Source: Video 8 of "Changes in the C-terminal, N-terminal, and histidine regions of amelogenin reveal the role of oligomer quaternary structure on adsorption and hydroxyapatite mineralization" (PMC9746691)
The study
A cell-free study of amelogenin, a protein critical to the formation of hydroxyapatite (HAP) in tooth enamel. The authors made recombinant variants lacking chosen residues in the N-terminus, the central histidine region or the C-terminus, and compared them with the full-length protein rpM179 for their interaction with HAP and their effect on mineralization.

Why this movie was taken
It is one of a series filming each protein at low (15.6 ppm) and high (125 ppm) concentration. This one is SEKR (S16, E18, K24 and R31 removed from the N-terminus) at 125 ppm (µg/ml), in 25 mM Tris buffer, pH 8.0, at ambient temperature. It is an in situ atomic force microscopy view of the (100) face of a single HAP crystal; there is no fluorescent marker. The colours are presumably a height map, brighter being higher (no colour scale is given). Single panel, 38 frames; the printed clock runs from 0 to 124.52 min, zero being injection of the protein solution into the liquid cell. Scale bar 200 nm.

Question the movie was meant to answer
What, if anything, changes on the HAP surface over time after this protein solution is added, how fast, and in what arrangement?

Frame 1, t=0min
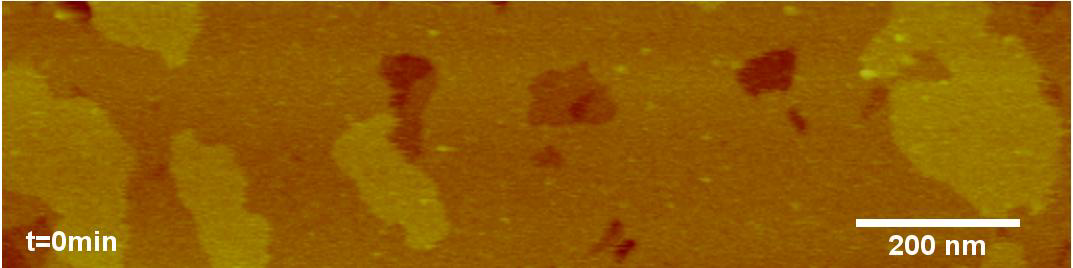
Enamel mineral forms in a matrix dominated by amelogenin, a largely disordered protein that self-associates into oligomers and larger assemblies and binds hydroxyapatite through charged and polar side chains. Here that system is reduced to one crystal's (100) face, the protein and buffer. In other work, amelogenin adsorbs to this face, with the charged C-terminus a recognised contributor. SEKR keeps the C-terminus and histidine region but loses Ser16, Glu18, Lys24 and Arg31. Ser16 is phosphorylated in native amelogenin, though bacterially made protein would normally lack that phosphate. The experiment asks whether these N-terminal residues are needed for binding, or for organising protein once bound. With no calcium or phosphate listed in the buffer, new relief would more likely be protein than mineral, while slow dissolution remains possible.

At injection the crystal still looks essentially bare. Broad, flat terraces carry raised islands with lobed edges, probably incomplete mineral layers, and pits roughly 50–100 nm across; one has a deeper centre, so several layers are exposed. Only scattered small specks stand above them, with a few clustered on the large right-hand island. These could be early-adsorbed protein or residue; height alone cannot tell. No ordered array or continuous coat is visible, so these islands and pits serve as the landmarks for later change.

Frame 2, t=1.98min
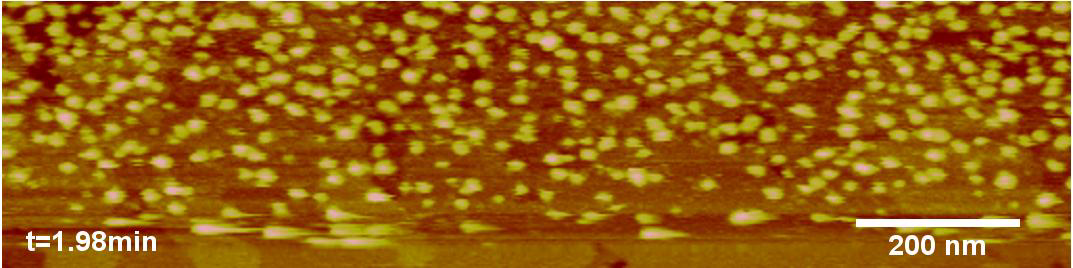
SEKR binds the crystal within two minutes, so losing these four N-terminal residues does not prevent adsorption. The protein arrives as discrete, rounded particles, mostly about 15–25 nm wide. Even allowing for broadening by the tip, they are probably oligomers or small nanosphere-like assemblies rather than single 20 kDa chains. In other work, amelogenin near pH 8 forms such assemblies in solution; whether these formed there or on the mineral is unresolved.

Particles lie across terraces and within pits, with no obvious preference for step edges and no regular order, as expected if binding sites recur over the whole face. Coverage thins toward the lower edge, where bare terrace remains. If this scan ran upward, that gradient records adsorption during the frame rather than a preferred region. Streaked particles there may be loosely held and dragged by the tip. A surviving pit marks the same crystal area; fainter islands need not mean dissolution, because tall particles and levelling compress their contrast.

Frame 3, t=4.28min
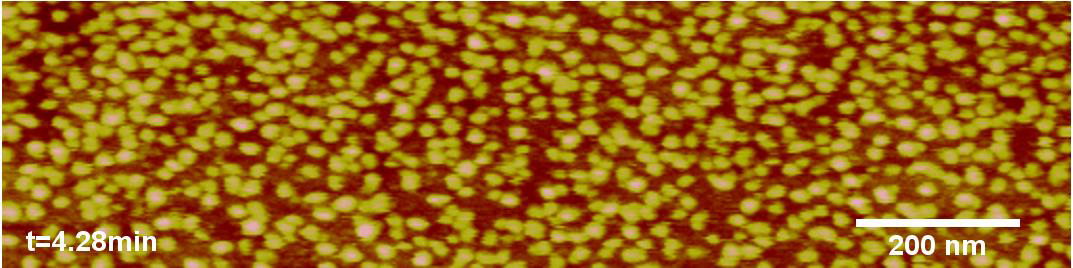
SEKR keeps adsorbing onto the crystal, and it does so both by adding new particles and by building up those already there. After a field drift of about 40 nm, many earlier particles can be recognised in the same mutual arrangement, with newcomers in the gaps between them. Those particles have therefore stayed bound without obvious lateral movement for about two minutes, implying attachments stable on this timescale even without the four deleted residues. Nearly all of the isolated ones are wider, from about 16 to 20 nm at half height. The bound assemblies probably recruit more protein or spread on the mineral, although protein picked up by the tip would broaden every particle in the same way.

The formerly sparse lower part is now as crowded as the rest, supporting the idea that the earlier gradient recorded adsorption during the scan. The dragged streaks are gone too, probably because particles there have settled more firmly. Dark gaps remain, and the layer is still disordered: particles touch in pairs and short runs that crowding alone could explain.

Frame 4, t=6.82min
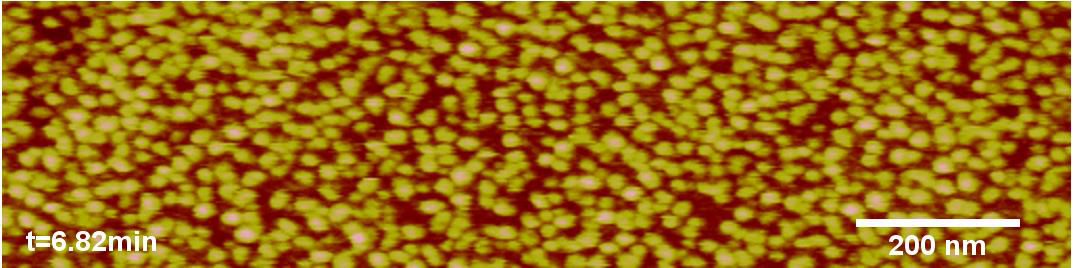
SEKR is now filling in the remaining bare mineral. Allowing for a slight drift, single particles, touching pairs and the short diagonal row can still be matched to their earlier positions, so most of the bound protein has neither left nor visibly moved in 2.5 min. New particles have landed between them, some beside existing ones, so isolated particles now often belong to touching clusters or short strings. A few look larger or better defined, perhaps through added protein or a neighbour too close for the tip to resolve, so slight growth cannot be excluded; addition still dominates.

Bare patches shrink but persist, and no clearly taller second tier appears, as expected if protein binds mainly to open mineral rather than stacking on itself. With neighbours essentially fixed, late arrivals must fit leftover gaps, which would slow adsorption and leave a disordered layer. The short strings run in several directions, so they show no common alignment yet.

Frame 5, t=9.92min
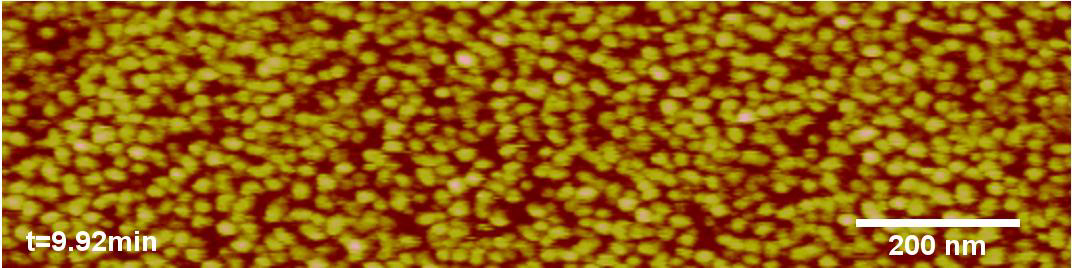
SEKR goes on filling open mineral, only more slowly than before. After a uniform drift of about 13 nm, most particles, including isolated ones and touching pairs, match their earlier neighbours, so they have neither detached nor moved noticeably. Between them new particles have appeared in formerly dark gaps, and the particle count has risen by about a tenth in three minutes, while clear losses are rare. Earlier particles are no longer widening, so the layer now gains protein by addition rather than enlargement. Many newcomers are lower than their neighbours and could be smaller oligomers or weakly held protein.

One broad particle now resolves into two touching ones, so part of the increase comes from close packing that the tip now separates. Bare mineral remains in gaps wide enough for a particle, so lack of space alone may not explain the declining rate. Repulsion from bound neighbours, less suitable mineral sites or depletion of protein near the surface could contribute. The layer still has no common alignment or clear second tier.

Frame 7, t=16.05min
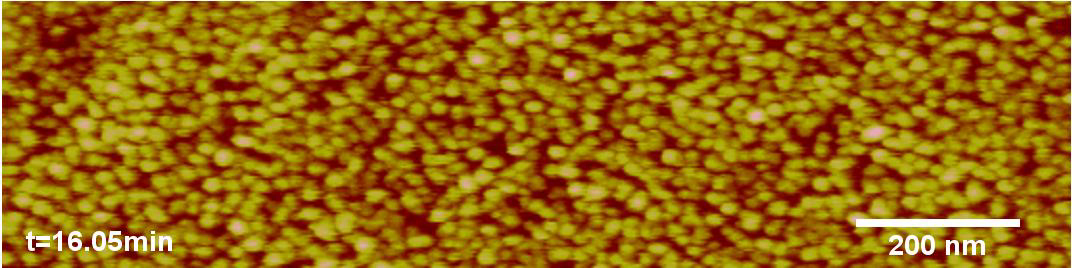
SEKR continues to bind the remaining bare mineral, so the slowdown just before this was not saturation. Over six minutes the wider gaps in the middle of the field have broken up into narrower channels, largely through small, low features appearing between particles already there. One faint spot in an open gap has kept its place since 9.92 min and so now counts as bound material, still lower than its neighbours. Another has become clearer beside an established particle.

These low features may be smaller oligomers that fit gaps too tight for full-sized particles, or particles the tip cannot fully reach; a blunter tip would also make gaps look shallower. Most of the older particles I can follow keep their neighbours after a uniform drift, so filling still proceeds around an essentially fixed layer. The pit at the upper left remains recognisable beneath it, consistent with a thin coat. Packing is denser, but there is still no convincing common alignment or second tier.

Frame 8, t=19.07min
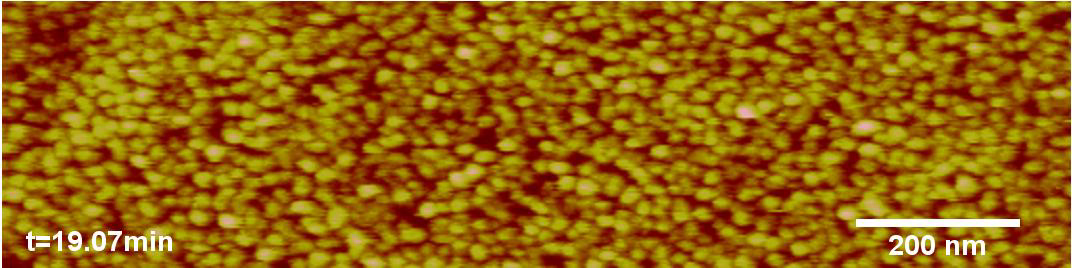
SEKR is still being added to the crystal, but in small amounts: over three minutes the particle count rises by only a few per cent, and the main channels and dark gaps keep their shapes. After a uniform drift of roughly 10–15 nm, the tall particles in the middle of the field, including touching pairs and an isolated one, match their earlier neighbours. These full-sized assemblies therefore remain anchored, probably by several contacts each with the mineral.

The smaller features are less constant. About nine in ten of the taller particles are found again, against roughly three in four of the lowest. Several low spots between established particles have faded, while somewhat more have become clearer in formerly dark gaps. This could mean that small oligomers with fewer contacts come and go while the larger ones stay, but changes in tip tracking could produce the same effect in such shallow features. I should therefore treat the earlier low spots as tentatively rather than securely bound. The layer still lacks a common alignment or second tier.

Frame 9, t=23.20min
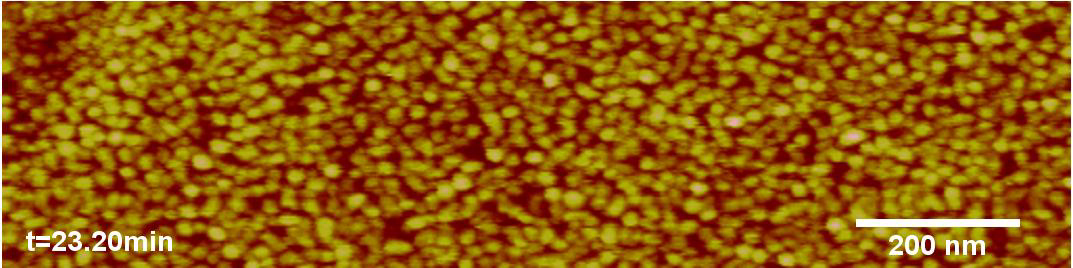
The bound SEKR layer remains almost fixed, with at most slow filling of small gaps. After a uniform drift of about 20 nm, the tall particles in the middle of the field, a short diagonal string and the larger gap beside it keep their mutual arrangement. These assemblies have therefore neither detached nor visibly moved in four minutes, which fits multipoint attachment to the mineral.

The clearest candidate for new binding is a rounded spot between two established particles, where there was only a faint trace at 19.07 min. Several other low features persist, which weakens my suggestion that the smaller material readily comes and goes. However, particle edges are crisper here, so better tip tracking may explain some of the gain. A particle-wide gap staying open suggests that repulsion or poor local binding sites limit filling, not space alone. The layer still has no common alignment or second tier.

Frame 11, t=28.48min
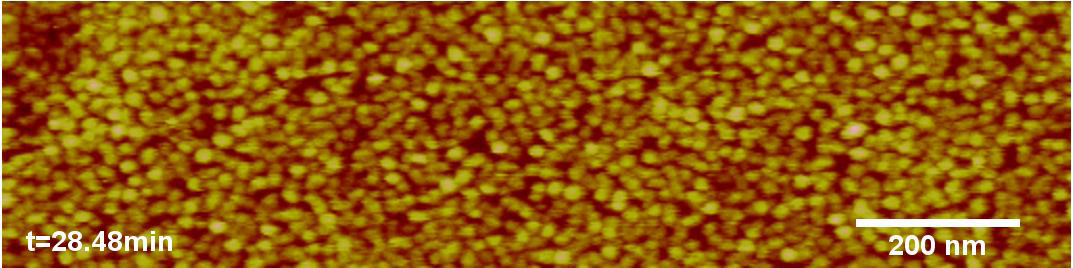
SEKR is still topping up its layer slowly, around particles that stay anchored. Tall assemblies in the middle of the field, and the particle-wide gap beside one of them, keep their arrangement after a small drift over five minutes. Near the left edge, a faint low spot beside a tall particle at 23.20 min has become a distinct rounded particle at the same spacing, and a nearby broad particle now shows two lobes. The first change suggests that some low features mature into full-sized particles, probably by recruiting more protein or by settling from a loosely held state. This qualifies the earlier view that filling involves only new particles.

Many gaps in the middle also look shallower, with low material between the taller particles. That could be protein filling leftover mineral, but poorer tip access or rescaled heights could mimic it. The surviving gap and upper-left pit show that coverage is still incomplete and thin, with no common alignment or second tier.

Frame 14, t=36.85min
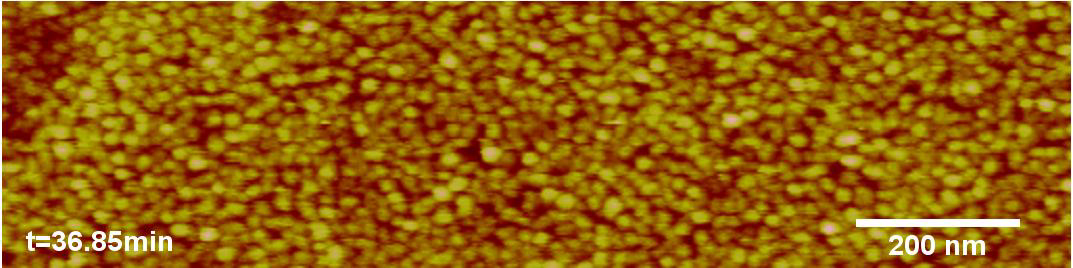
The SEKR layer is now mostly being maintained, with slow local additions. Over eight minutes, tall particles near the left edge and in the middle of the field keep their neighbours after a small uniform drift, so the larger assemblies remain anchored.

The clearest gains are beside particles already bound. Right of centre, a low feature next to a tall particle has risen until the two form a touching pair of similar height, and near the upper-left pit, protein has extended the flank of a broad particle into a formerly dark gap. Both built up over several minutes and persisted, strengthening the idea that low material can mature, probably by recruiting protein or settling into better contact with its neighbours; changing tip tracking could exaggerate the height gain.

The particle-wide gap beside the central tall particle is still open, so filling remains selective. The pit stands out again, so the coat still follows the mineral's relief, with no common alignment or clear second tier.

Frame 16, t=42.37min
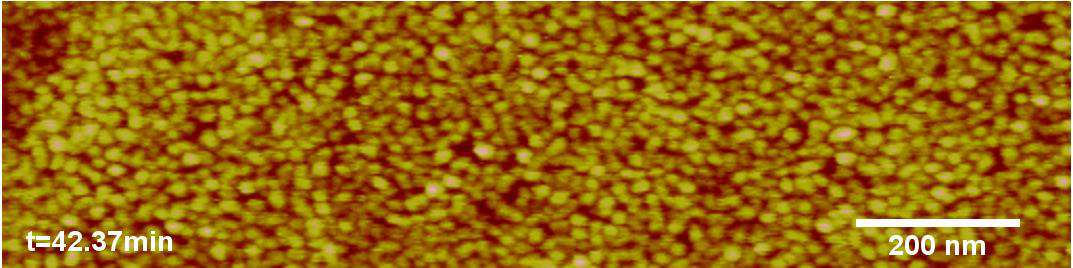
The SEKR layer is still mostly being held in place, with little certain gain over these five and a half minutes. After a uniform drift of roughly 10 nm, the central tall particle, its right-hand neighbour and the open gap beside it keep their arrangement, as does the touching pair right of centre. That pair has now persisted at similar height, supporting its reading as bound protein rather than a momentary tracking error.

The clearest candidate for new build-up is near the upper-left pit, where low, blurred material beneath a tall particle now stands out as two separate rounded particles. Small oligomers may have recruited more protein or compacted there, but particle edges are crisper across the field and a broad neighbour also resolves into lobes, so sharper imaging could explain much of this.

The central gap has now stayed open for more than 30 minutes beside filled sites. It lies over mineral that was flat terrace at 0 min, so it is a true gap in the coat, probably over mineral that is poorly accessible or unfavourable for binding. The wider dark areas right of centre and below the central particle are different: they coincide with pits seen in the bare crystal, so there a coat of protein follows lower mineral. The coat still has no common alignment or clear second tier.

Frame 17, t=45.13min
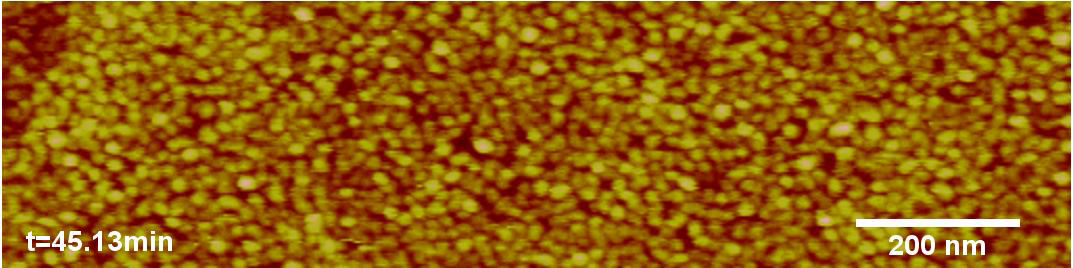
The SEKR layer is still anchored as a whole, but it has stopped gaining protein overall: single assemblies keep being remodelled, as before, and losses now match the gains. After a uniform drift of under 10 nm, the central tall particle, its left-hand neighbour and the touching pair below them keep their arrangement, and the long-lived gap remains open.

Just below and to the right of that pair, a low patch has risen into a distinct tall particle at the same spacing, another candidate for low material that recruits protein or settles more firmly. Nearby, an elongated particle now resolves into two, probably because the tip separates neighbours that were already there. The broad particle between them and the pair has dropped to two smaller, lower spots. This suggests that some oligomer was lost or rearranged, possibly nudged by the tip, so not every large particle is permanently fixed. Each change needs to persist.

Overall coverage has not clearly changed. The upper-left pit still shows through, and there is no common alignment or second tier.

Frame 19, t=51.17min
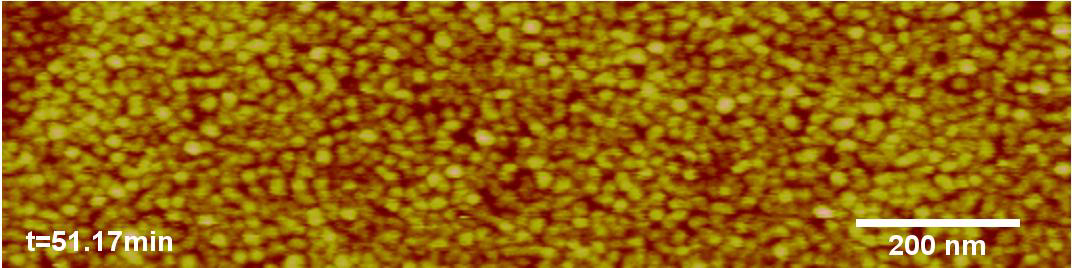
SEKR is now exchanging or rearranging some bound protein within a layer that is otherwise anchored, with no clear net gain in six minutes. After a drift of roughly 10 nm, the central tall particle and its adjacent open gap persist, as do two tall particles right of centre that keep their spacing.

Around those two, however, protein has been lost. The broad particle beside the left one has dropped to a small, low spot, and the tall particle below and to the right of the other has faded stepwise almost to its surroundings. Because the anchored pair stays tall and sharp, poorer imaging alone is an unlikely cause. Some oligomers have probably detached, spread or shed subunits, although the tip could have helped.

Below and to the right of the central particle, a dark channel looks slightly wider, but no more than it has fluctuated before. It lies at the edge of a shallow pit seen in the bare crystal, so it does not by itself show lost protein. Another particle nearby looks taller, though only in this latest scan. Anchoring therefore seems to vary between assemblies. The upper-left pit still shows through, with no common alignment or second tier.

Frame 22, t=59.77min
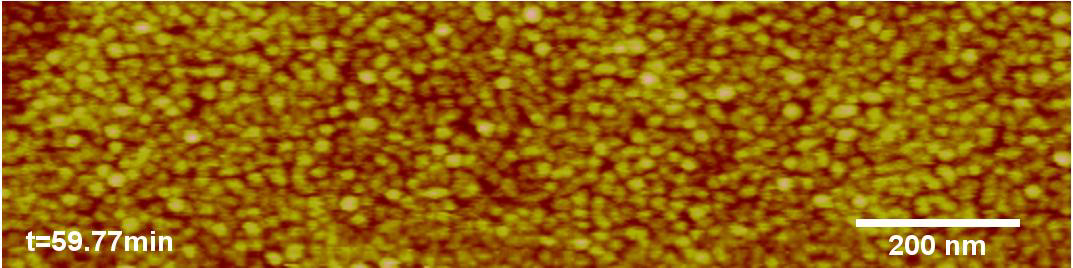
SEKR is still turning over locally within an anchored layer, with gains and losses roughly balancing over these eight and a half minutes. After a uniform drift of roughly 10 nm, the central tall particle and the tall pair right of centre keep their arrangement.

Up and to the left of that pair's left member, low material has become one of the tallest particles in the field. It first appeared as a streaky patch, then as a compact particle that persisted, as expected if loosely held protein settled or recruited more chains. Near the left edge, a broad tall particle has faded stepwise into a low, elongated patch while a neighbour just below it rose and remains distinct. Such opposite pairs need not mean transfer of subunits: across the layer, changes in neighbouring particles are essentially independent of each other, so separate loss and gain is the simpler reading. A tall particle near the scale bar has also lowered.

The long-lived central gap is still open and as deep as before, so this remodelling has not filled it. The coat still has no common alignment or clear second tier.

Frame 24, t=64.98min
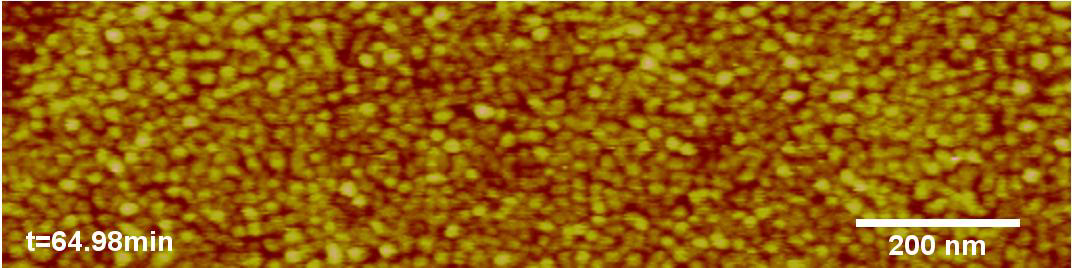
SEKR keeps remodelling its bound layer locally, with no clear net gain in coverage over these five minutes. After a uniform drift of about 20 nm, the central tall particle and several tall particles to its right keep their arrangement, so most full-sized assemblies remain anchored.

The clearest changes are at the lower left. A low, elongated patch first shortened and then became a compact, tall particle without leaving its place among its neighbours, as expected if loosely arranged protein pulls together or recruits chains. Farther down and to the right, a tall particle dropped stepwise to a low, flattened remnant, so an oligomer probably shed subunits or spread, though the tip may have helped. Gain and loss this close together are no commoner across the layer than independent events would make them, so they give no evidence that protein passed between the two.

The central gap remains dark and open. The layer remains disordered, without a clear second tier.

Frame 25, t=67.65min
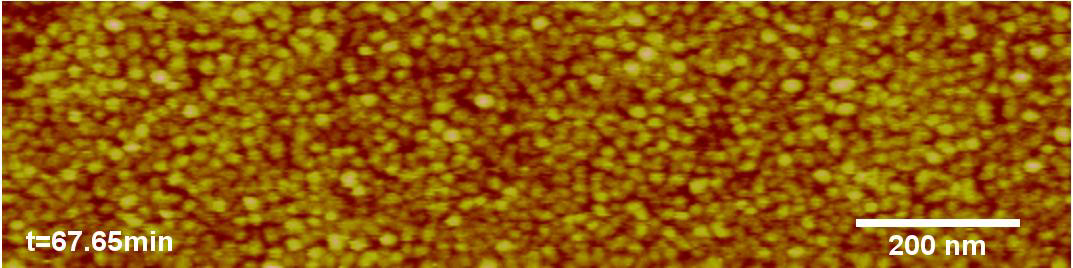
SEKR keeps rebuilding its layer from protein already on the crystal, with no clear net gain in coverage. After a uniform drift of roughly 10 nm, the central tall particle and most tall particles right of centre keep their neighbours, so the larger assemblies stay anchored.

Just below and to the left of the tallest particle in the right-of-centre group, lower, ill-defined material has become a tall, rounded particle within 2.7 min. Farther down, two faint patches between established particles have also sharpened into distinct ones. Protein is probably being recruited there, or loosely arranged chains are compacting. A touching pair nearby stays in place but has lowered, so a general rise in height contrast cannot explain these gains; shedding of subunits or flattening could explain the loss. All need to persist.

The wide dark area to the right of that pair coincides with a pit present in the bare crystal at 0 min. It is therefore probably a coated hollow rather than mineral that protein refuses, and particles can be made out within it. Only smaller gaps over flat terrace, such as the one beside the central particle, suggest that existing protein favours build-up more than some remaining mineral does. There is still no common alignment or second tier.

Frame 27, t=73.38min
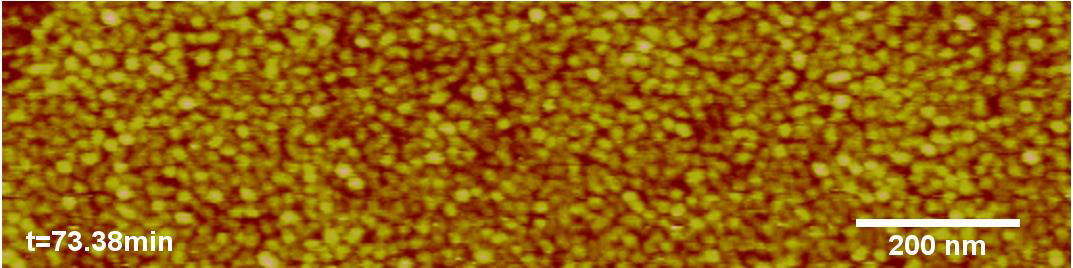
SEKR keeps reworking its anchored layer locally, here with gains clearest near the left edge. After a uniform drift of roughly 10 nm, a short chain of tall particles there keeps its arrangement. Just below it, a low, elongated patch first became compact and then rose into a distinct particle without leaving its place, as expected if loose protein gathers itself or recruits chains. Farther right, low material against an established tall particle has also become a rounded neighbour, but only in this scan, where brief tracking streaks make single-scan changes less secure.

Right of centre, the particle that had just built up persists, supporting real build-up there, although it now looks lower. A small spot farther down that sharpened in the same scan at 67.65 min has already sunk back, so some single-scan gains are only fluctuations. A tall particle farther right has faded, probably by shedding subunits or flattening.

The gap beside the central tall particle stays open and the upper-left pit still shows through. Remodelling therefore continues without full coverage, common alignment or a clear second tier.

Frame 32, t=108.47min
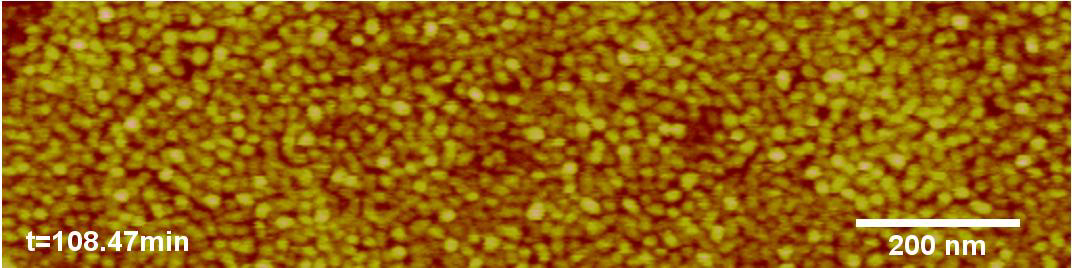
The SEKR layer has been partly rebuilt over these 35 minutes while its framework stays: fewer particles are found at their old sites than over the short intervals before, yet most of the tallest ones remain and the total number hardly changes. The central tall particle still marks its place, and its neighbour below and to the right rose within the first few minutes and is still tall. Farther below, an already bound particle and low material to its upper right have become tall assemblies. Both were present by 103.80 min and persisted, so they are unlikely to be tracking errors. With no scans between 78.83 and 103.80 min, I cannot say whether they grew gradually or in steps.

Nearby, a tall particle had dropped by 76.22 min and did not recover, probably by shedding subunits or flattening. Gains and losses together therefore leave the coat unchanged overall. Nothing shows whether the protein for a gain comes from a neighbour or from solution.

Dark channels in the middle, the wide hollow right of centre and the upper-left pit remain where the bare crystal had pits, so the coat still follows the mineral's relief after nearly two hours. The small gap beside the central particle, over flat terrace, is also still open, although narrower. There is still no common alignment or clear second tier.

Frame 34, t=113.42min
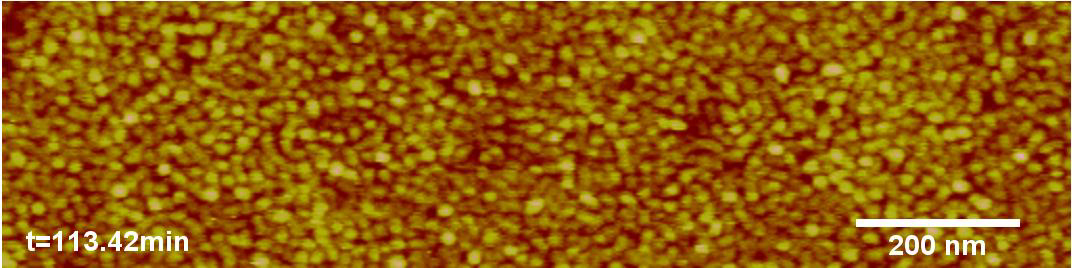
SEKR is still rearranging small amounts of bound protein within an anchored layer, with no clear net gain in coverage over these five minutes. After a uniform upward drift of several nanometres, the central tall particle and open gap beside it persist, as do the coated hollow right of centre and the upper-left pit.

Left of centre, a tall, rounded particle has faded stepwise to a low remnant, probably by shedding subunits or flattening. About 20–25 nm away, down and to its left, a spot absent at 108.47 min appeared faintly and then became distinct. Farther left, a low patch between a touching pair and its right-hand neighbour rose in the same gradual way. The opposite trends so close together argue against a general change in tip tracking. They do not show local transfer of protein, because across the layer a particle's gain or loss says almost nothing about what a neighbour at this distance does; separate shedding and recruitment from solution are enough.

Other tall particles, including members of the touching pair, only fluctuate in height, so I do not count them as growth or loss. There is still no common alignment or clear second tier.

